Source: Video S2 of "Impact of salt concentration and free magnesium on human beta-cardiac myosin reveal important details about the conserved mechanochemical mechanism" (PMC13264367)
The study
The authors compare normal (WT) human beta-cardiac myosin motor fragment (S1) with E525K, a dilated cardiomyopathy mutation in the activation loop, using purified proteins at different salt and free magnesium levels.

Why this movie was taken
It is a representative in vitro motility (actin gliding) assay; there are no cells. E525K S1 is fixed to a nitrocellulose-coated coverslip by an antibody and is not visible. The bright objects are rabbit skeletal actin filaments labelled with Alexa Fluor 555-phalloidin, in buffer with 2 mM ATP and methylcellulose, at 25 °C. It is a single fluorescence panel, labelled "E525K 1mM Mg". This is probably total MgCl2, matching the 0.2 mM free Mg condition in the text, but the paper does not say so for this file. The printed clock runs from 00:00 to 00:30, apparently 30 s with about one distinct image per second. Scale bar 10 µm.

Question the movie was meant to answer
Do actin filaments move over E525K myosin in this magnesium condition, and if so how, and how fast?

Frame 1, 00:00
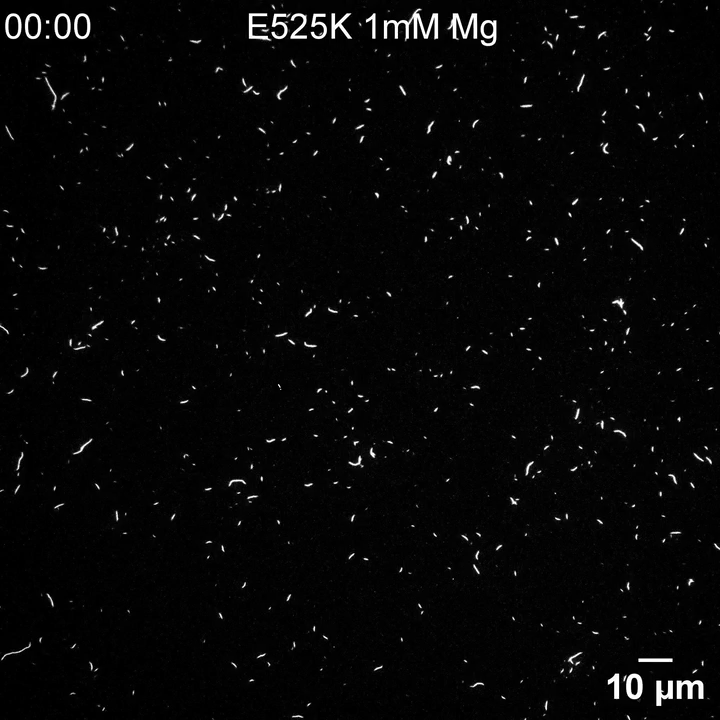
The system is a minimal piece of heart muscle contraction turned upside down: single-headed human β-cardiac myosin motors, anchored and unseen on the glass, face free actin filaments that phalloidin keeps from depolymerising. Each motor normally binds actin, releases phosphate and swings its lever arm, then releases ADP and detaches when new ATP binds. Because the motors are fixed, their strokes should push actin along its own axis, pointed end leading.

In other work on myosins, gliding speed is usually limited by how long heads stay strongly attached, largely set by ADP release, and free magnesium slows that step. Here 2 mM ATP probably chelates most of the magnesium, which should favour quick release. E525K swaps a negative charge for a positive one in the activation loop, which contacts actin's negatively charged N-terminus, so it may strengthen actin capture.

At time zero, actin is well dispersed and sharply in focus, consistent with motors and methylcellulose holding it near the surface. Most filaments are only about 1–3 µm long, with a few near 10 µm and some bent or clustered; shearing during handling or by the motors could explain the short pieces. One image cannot distinguish gliding from static binding, so motor activity remains untested.

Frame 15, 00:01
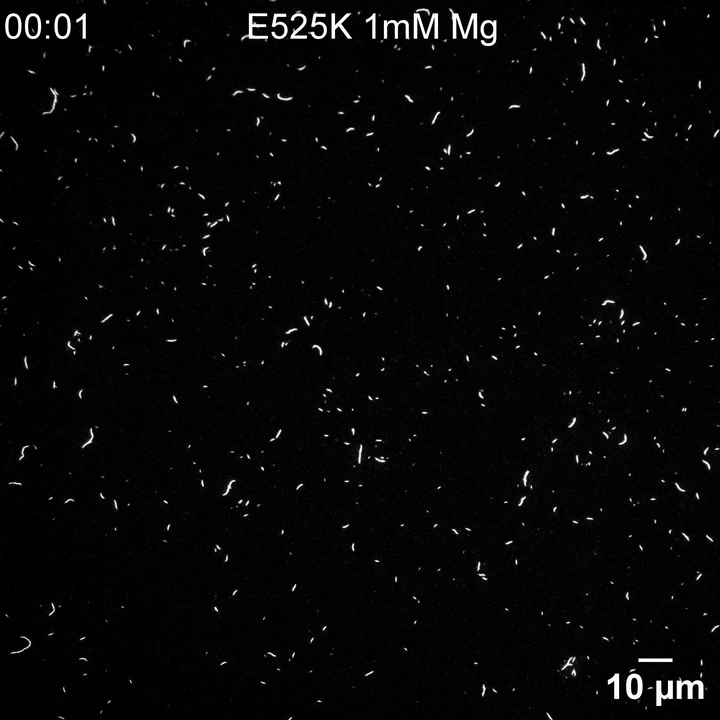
E525K motors are actively cycling with ATP and driving actin. Several filaments that can be matched across this second have advanced along their own length, some bending as they go, by roughly 3–4 µm. Neighbours travel in different directions, which rules out fluid flow or stage drift; each filament's polarity probably sets its heading. Axial movement of this size also fits motor strokes better than diffusion.

That gives a provisional speed near 3 µm/s, if the clock is accurate and the matches hold; many short filaments cannot be paired reliably. If the mutation strengthens actin capture, it does not lock these filaments in place here, so heads must be releasing actin. Quick ADP release at low free magnesium could contribute, but this movie has no comparison condition.

The long filament near the lower-left edge has curled into a hook, suggesting motors steer its flexible front while the rest follows. A tangle above the scale bar stays near its starting place, perhaps snagged on inactive heads or entangled.

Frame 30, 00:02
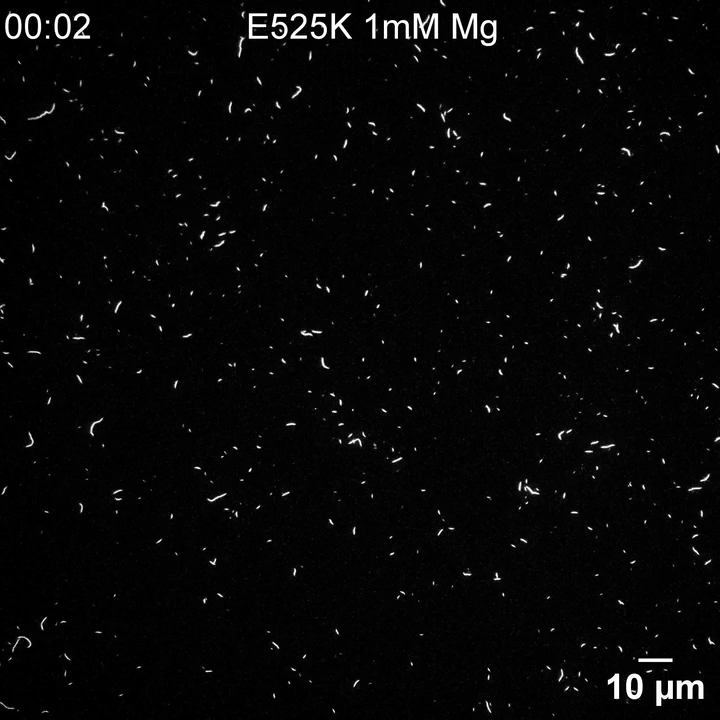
E525K motors keep actin gliding through a second interval, so the stroke-and-release cycle is sustained rather than a single burst. Filaments advance along their axes by about 4.7 µm in this clock second, against 3.1 µm in the first. Independent motors have no obvious reason to speed up together, so uneven image timing is a likely cause. Both values exceed the roughly 1–2 µm/s often reported for β-cardiac myosin, so the clock calibration needs checking before this is read as unusually fast ADP release.

Filaments also turn as they travel: an arched one near the field's centre slides down its curve and then bends the other way. The leading end probably swings thermally until another motor catches it, and the rest follows that path. The long upper-left filament straightens as it advances. The lower-left hook slides around its own U-turn by about the same distance as other filaments, its front now heading back down, so so tight a bend does not mean it is pinned.

The tangle above the scale bar has spread into separate short pieces, so my suggestion that it was snagged looks wrong; crossing filaments or fragmentation could explain it.

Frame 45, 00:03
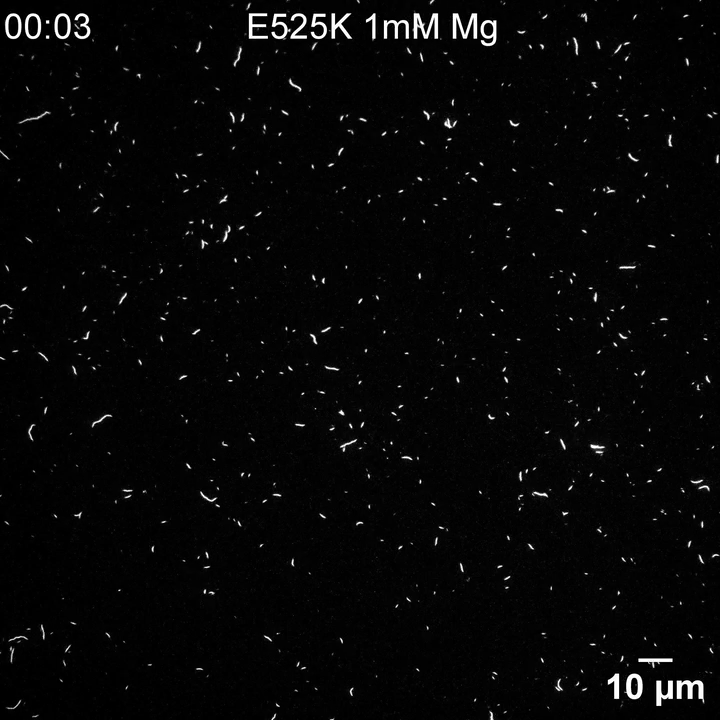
Actin keeps gliding over E525K motors, and filaments of different lengths now cover similar distances. The long upper-left filament and several filaments about 3–5 µm long each advance roughly 2.5–3.5 µm. This suggests that speed is not set by how many heads can reach a filament; it is probably limited by how quickly each head detaches, though only easily matched filaments are sampled. Successive steps of about 3, 4.7 and 3 µm, shared across the field, look more like uneven image timing than changing motor speed; the clock still needs checking.

The hooked filament near the top follows its bent tip around the turn and straightens behind it, fitting motor-guided steering at the front. In the cluster right of centre, two neighbours separate at similar speeds but in different directions, as independently oriented filaments would.

The lower-left hook has probably snapped at its tight bend. The front piece, about 4 µm long, continues downward, while the rear piece, about 6 µm, takes a new path to the left. After allowing for short neighbours nearby, the two together carry about the brightness of the whole hook a second earlier, as expected if motors pulling on both sides of the bend broke it.

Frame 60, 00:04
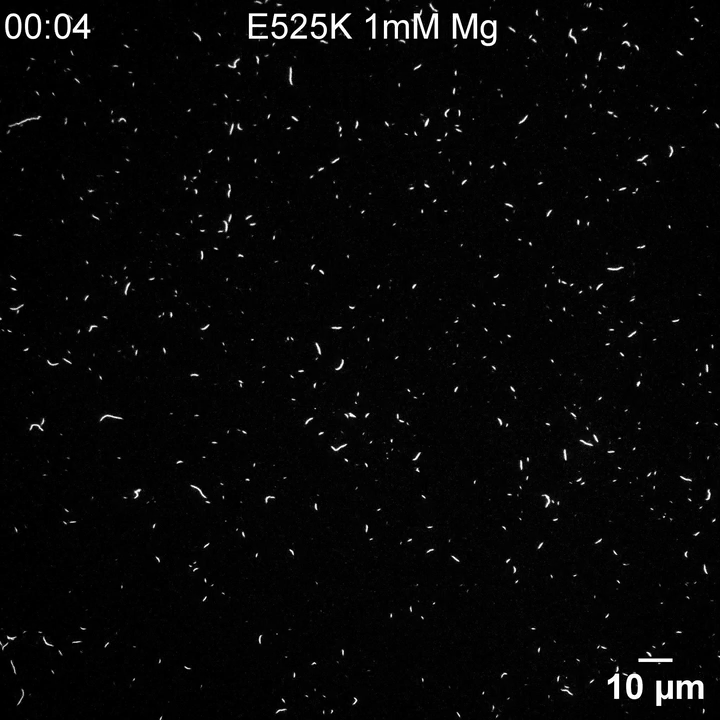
E525K motors keep driving actin, with no sign of ATP running down or of rigor-like heads building up. The long upper-left filament, the shorter horizontal one right of centre and several others each advance about 3–4 µm along their axes. Three of the four steps so far are close to 3 µm; the longer second step is shared by all filaments and is probably a timing effect.

The motors also bend filaments sharply while they glide. A nearly straight filament below the centre is now V-shaped, and one in the lower-right cluster has become a tight hook. Known actin stiffness (persistence length about 10–20 µm) makes such bends unlikely from thermal motion alone. Probably a newly bound motor redirects the tip, or briefly holds it, while heads behind keep pushing. The filament near the top, bent earlier, has straightened and moved on, so bending need not mean arrest.

At the lower-left edge, the front piece of the former hook slides about 3.5 µm downward and stays well clear of the rear piece, which supports a real break rather than a dim stretch. A motor-bent filament can therefore be lost to severing as well as steered.

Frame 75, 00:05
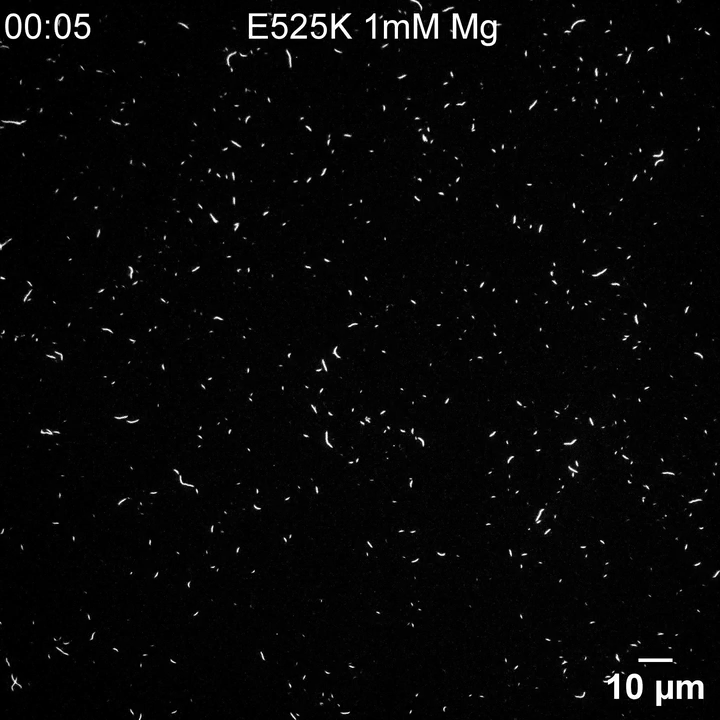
E525K motors keep pulling each filament along the heading set by its own polarity, and two filaments just left of centre show this well. They start as near neighbours and slide past each other in opposite directions, so shared flow cannot explain the motion. These two, the horizontal filament right of centre, and the long upper-left one now leaving the field each advance roughly 4–5 µm. This is the second such long step, three clock seconds after the first and again shared by filaments of every length, so a repeating gap in image timing is likelier than a burst of motor activity.

The bends are again transient. The V-shaped filament has carried its leading arm around a corner, and the lower-right hook appears to have straightened and moved on. Heads behind the tip probably keep pushing until the whole filament follows the new path, arguing against lasting arrest by locked motors.

At the lower-left edge, the front piece of the broken hook, heading down, now crosses a different filament heading up, and together they form an X. The upward one entered from the field's edge at 00:02, so it is not a hook fragment; their crossing shows opposite polarity, not how the hook came apart.

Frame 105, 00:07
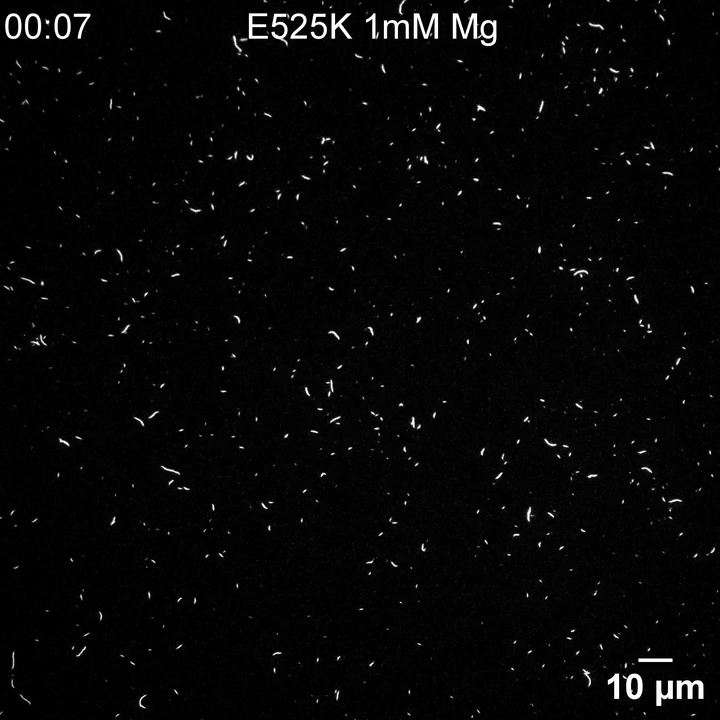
E525K motors keep cycling at an unchanged pace, and each filament holds its own polarity-set heading. The two filaments just left of centre that passed each other keep separating, one upward and one downward. They, the horizontal filament right of centre and several others each advance about 2.5–3.5 µm per clock second in both seconds. Two short steps after a long one repeat the earlier sequence, which keeps uneven image timing as the best explanation; counting all three steps, the average is about 3.7 µm per clock second.

Front-led steering recurs. The bright filament in the upper right-centre glides leftward while changing from slightly tilted to cupped, then arched, probably as successive motors catch its swinging tip and the rest follows. The former V below left of centre has straightened and kept moving, so its bend was not a lasting stall.

At the lower-left edge, the X comes apart as its two filaments pass: the front piece of the broken hook continues downward, while the independent filament glides up. Crossing did not stop either one, so opposing headings on the same motors need not jam.

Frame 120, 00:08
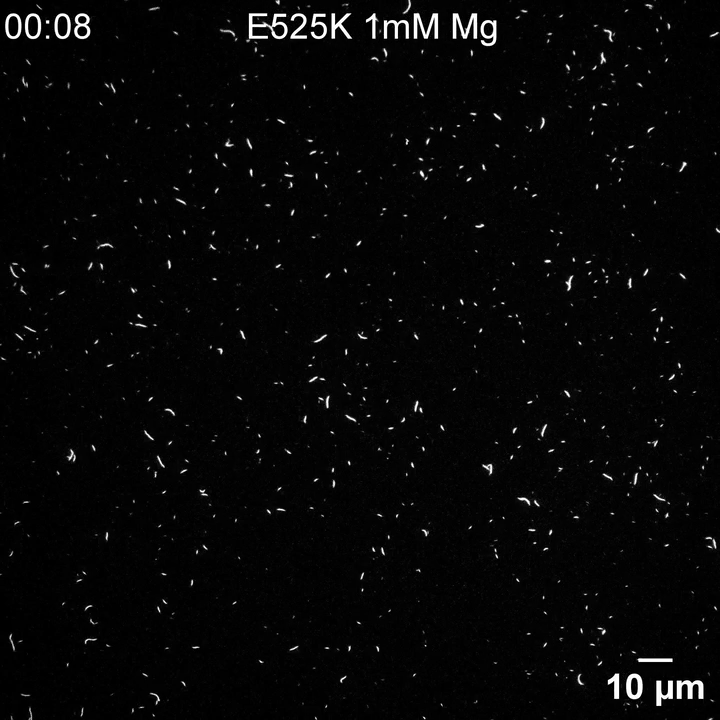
E525K motors continue to drive nearly every traceable filament, and this interval shows best how a changed heading passes along the actin. The bright filament in the upper right-centre, arched a second ago, now lies nearly vertical after following its curve leftward and down. One in the lower right-centre has apparently turned from upright to almost horizontal. Motors probably catch the bending tip, and those behind push the rest along the new path.

Traceable filaments, long and short, shift about 4–5 µm, the third long step in a row to arrive three seconds after the last. Uneven image timing behind the rounded clock explains a shared, regular rise better than faster detachment.

A small triangular figure has appeared right of centre where two or three filaments were converging; crossing is likelier than one being folded by motors. At the lower-left edge, the front piece of the broken hook keeps heading down while the filament that crossed it climbs away, each holding the heading its polarity sets.

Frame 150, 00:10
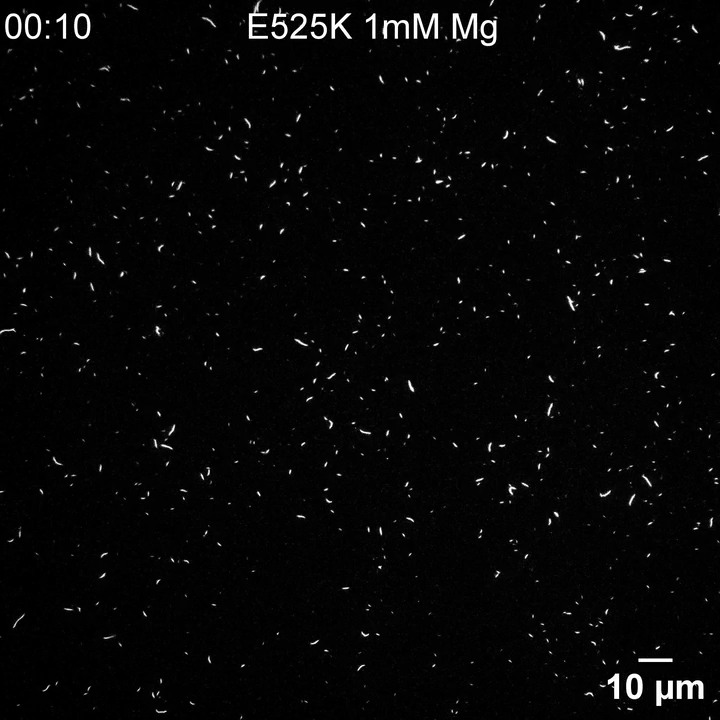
E525K motors hold a steady pace through both seconds. Four clearly traceable filaments right of centre, among them a nearly upright one and a smaller tilted one above it, each advance close to 3 µm per second along their axes, twice in succession. These are again two short steps after a long one, in filaments of all lengths, so the alternation probably lies in image timing; the motors themselves look steady at about 3.7 µm per clock second over a whole cycle. Repeatable speed is what a continuously cycling motor population with ample ATP should give; the clock still limits the absolute value.

Three neighbouring filaments in the lower-right cluster turn nearly parallel, then two slide down while the third passes upward between seconds, so the same patch of motors drives opposite headings. Actin polarity, not motor arrangement, is probably the cause.

The triangular figure comes apart, one upright filament gliding away upward, which supports crossing over folding. Nearby, a longer filament crumples into a crooked shape while still advancing, perhaps because its front is briefly held or redirected, though overlap with a neighbour is possible.

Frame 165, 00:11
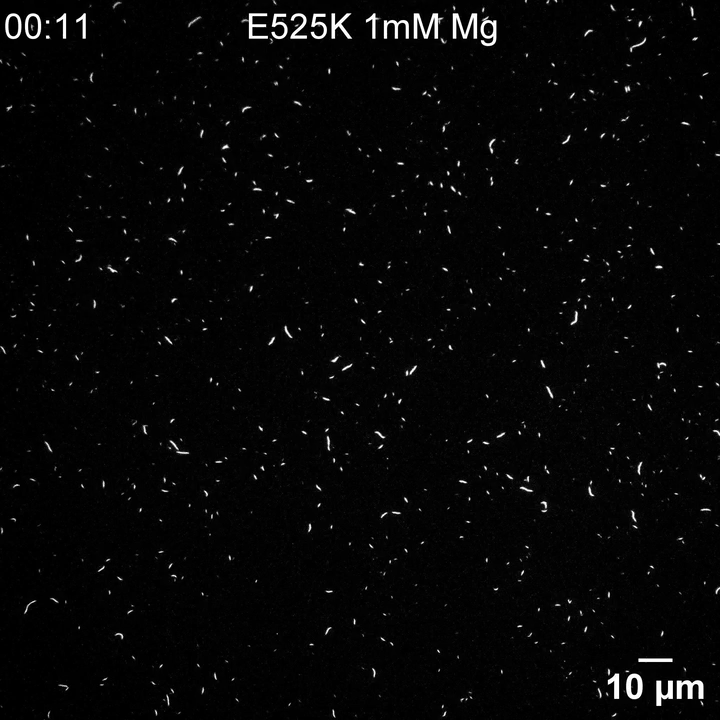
E525K motors are still cycling, and filaments keep both moving and steering. The upright filament right of centre and the smaller one above it each advance about 5 µm, as do several others (4–5 µm). Because short and long filaments lengthen their steps together, then shorten them together, uneven image timing is likelier than motors speeding up at once. Averaged over the movie so far, about 3.7 µm per clock second is the best provisional figure.

Headings change without a stall: the upright filament has tilted the other way while rising, and one further up has bent into a dog-leg while sliding down, probably as motors capture the swinging front. In the lower-right cluster, neighbours continue in opposite directions, consistent with lasting polarity.

The crooked shape seen below and right of centre now looks like a nearly straight filament beside a short separate piece, favouring overlap over crumpling. A tight C-shaped figure nearby, arising where two short filaments lay close together, may have the same explanation.

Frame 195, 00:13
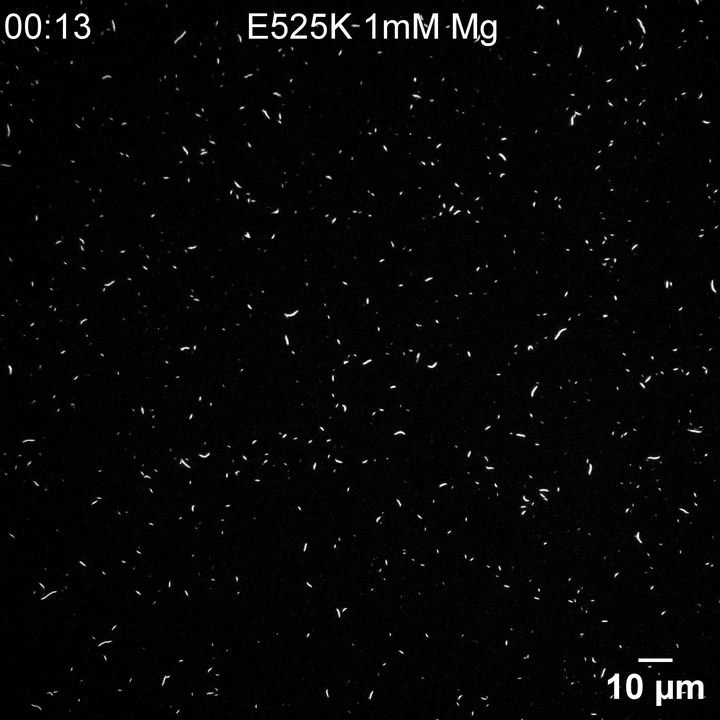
E525K motors can turn a filament right around without stalling it. The upright filament right of centre, last seen rising, arches over to the left and then heads back down, covering close to 3 µm in each second. Its polarity need not change: the pointed end probably still leads, but motors capture the swinging front on a new heading and those behind push the rest around the bend. The shorter filament above it keeps rising and curls into a small arch, while one in the lower right swings from upright to nearly horizontal as it advances.

These and three other filaments move about 2.5–3.5 µm per second, so the steps shorten together again. That favours uneven image timing over changing motor kinetics, and an average near 3.7 µm per clock second still holds once the longer third step is counted.

The C-shaped figure has separated into several short filaments, supporting crossing or overlap rather than one filament folded or trapped by motors.

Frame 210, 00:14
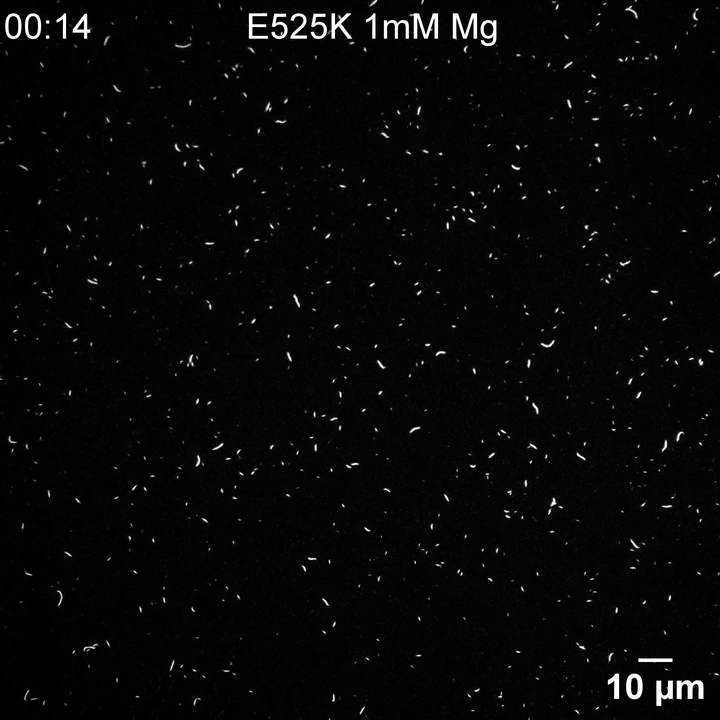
E525K motors are still cycling, and this interval's common step points to timing rather than kinetics. About eight traceable filaments, short and long, each advance about 4.5–5 µm. Long steps have now ended at clock 00:02, 00:05, 00:08, 00:11 and 00:14, with roughly 3 µm steps between. Independent motors have no evident reason to speed up together every third second, so a sampling pattern with two short gaps and one longer one is the likelier cause. Averaging the whole cycle gives about 3.7 µm per clock second, steadier than any single step.

Steering continues without stalling: the longest filament right of centre slides down-left and bends its front upward into a shallow V. Near the right edge, two horizontal filaments approach from opposite directions, one turning upright and the other hooking downward, as independent polarities allow.

In the lower-right cluster, neighbours converge into a branched figure. No branching protein is reported in this assay, so crossing filaments are the probable explanation.

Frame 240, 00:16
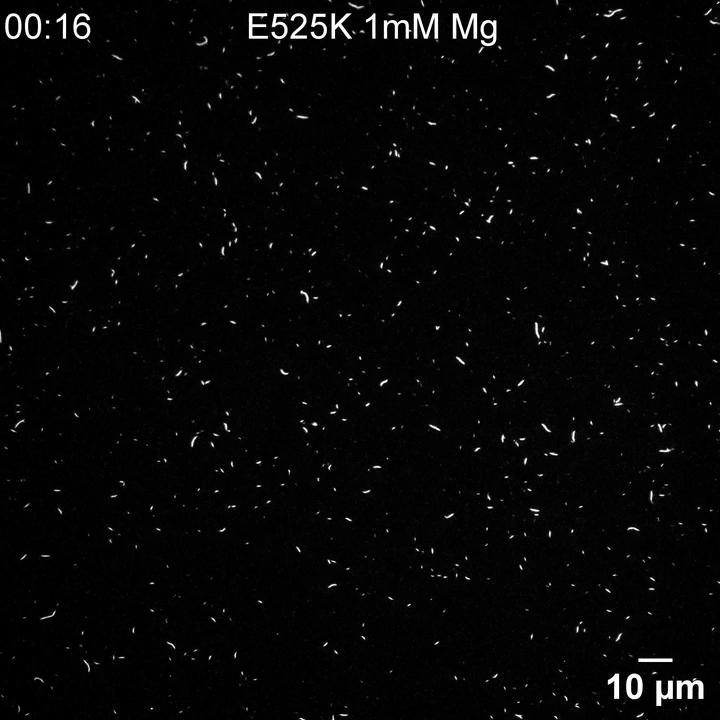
E525K motors keep cycling at the same underlying rate, and this interval passes a test of the timing idea. A repeating pattern of two short gaps and one long gap predicts two short steps after the long one at 00:14, and six well-tracked filaments right of centre do advance about 3 µm in each second. With the longer third step included, about 3.7 µm per clock second still stands; the next second should be long again.

The two bright filaments near the right edge slide past each other, one rising and the other descending, before the second turns nearly horizontal. Motors on the same patch of glass thus push neighbours oppositely, as actin polarity requires.

The longest filament right of centre swings from a shallow V to nearly upright while still moving upward, so its front again probably leads and the rest follows. The branched figure in the lower-right cluster has come apart into separate short pieces, supporting crossing filaments over branching or lasting trapping by bound motors.

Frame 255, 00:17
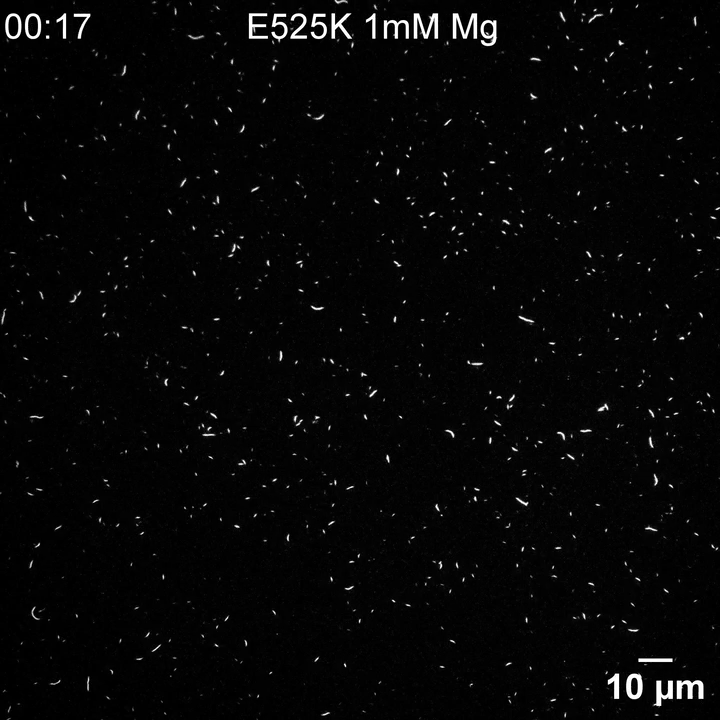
E525K motors keep gliding actin at the same underlying rate, and the timing prediction holds: this second is long again. About ten traceable filaments, from short ones to the longest right of centre, each advance about 4–5 µm after two steps near 3 µm. The ratio, a little over 3:2, is what uneven sampling could give, so about 3.8 µm per clock second stands as an average over the cycle, with the clock itself still unchecked.

The longest filament turns from nearly upright to strongly tilted as it moves up and left. An upright one in the lower-right cluster becomes horizontal while heading right, and another hooks its front downward as it glides. In each case the motors probably catch the front on a new heading and the body follows without stalling.

Toward the right edge, two touching filaments seem to shift left together, still in contact. Similar polarity would explain this as well as a link between them; whether they separate will help decide.

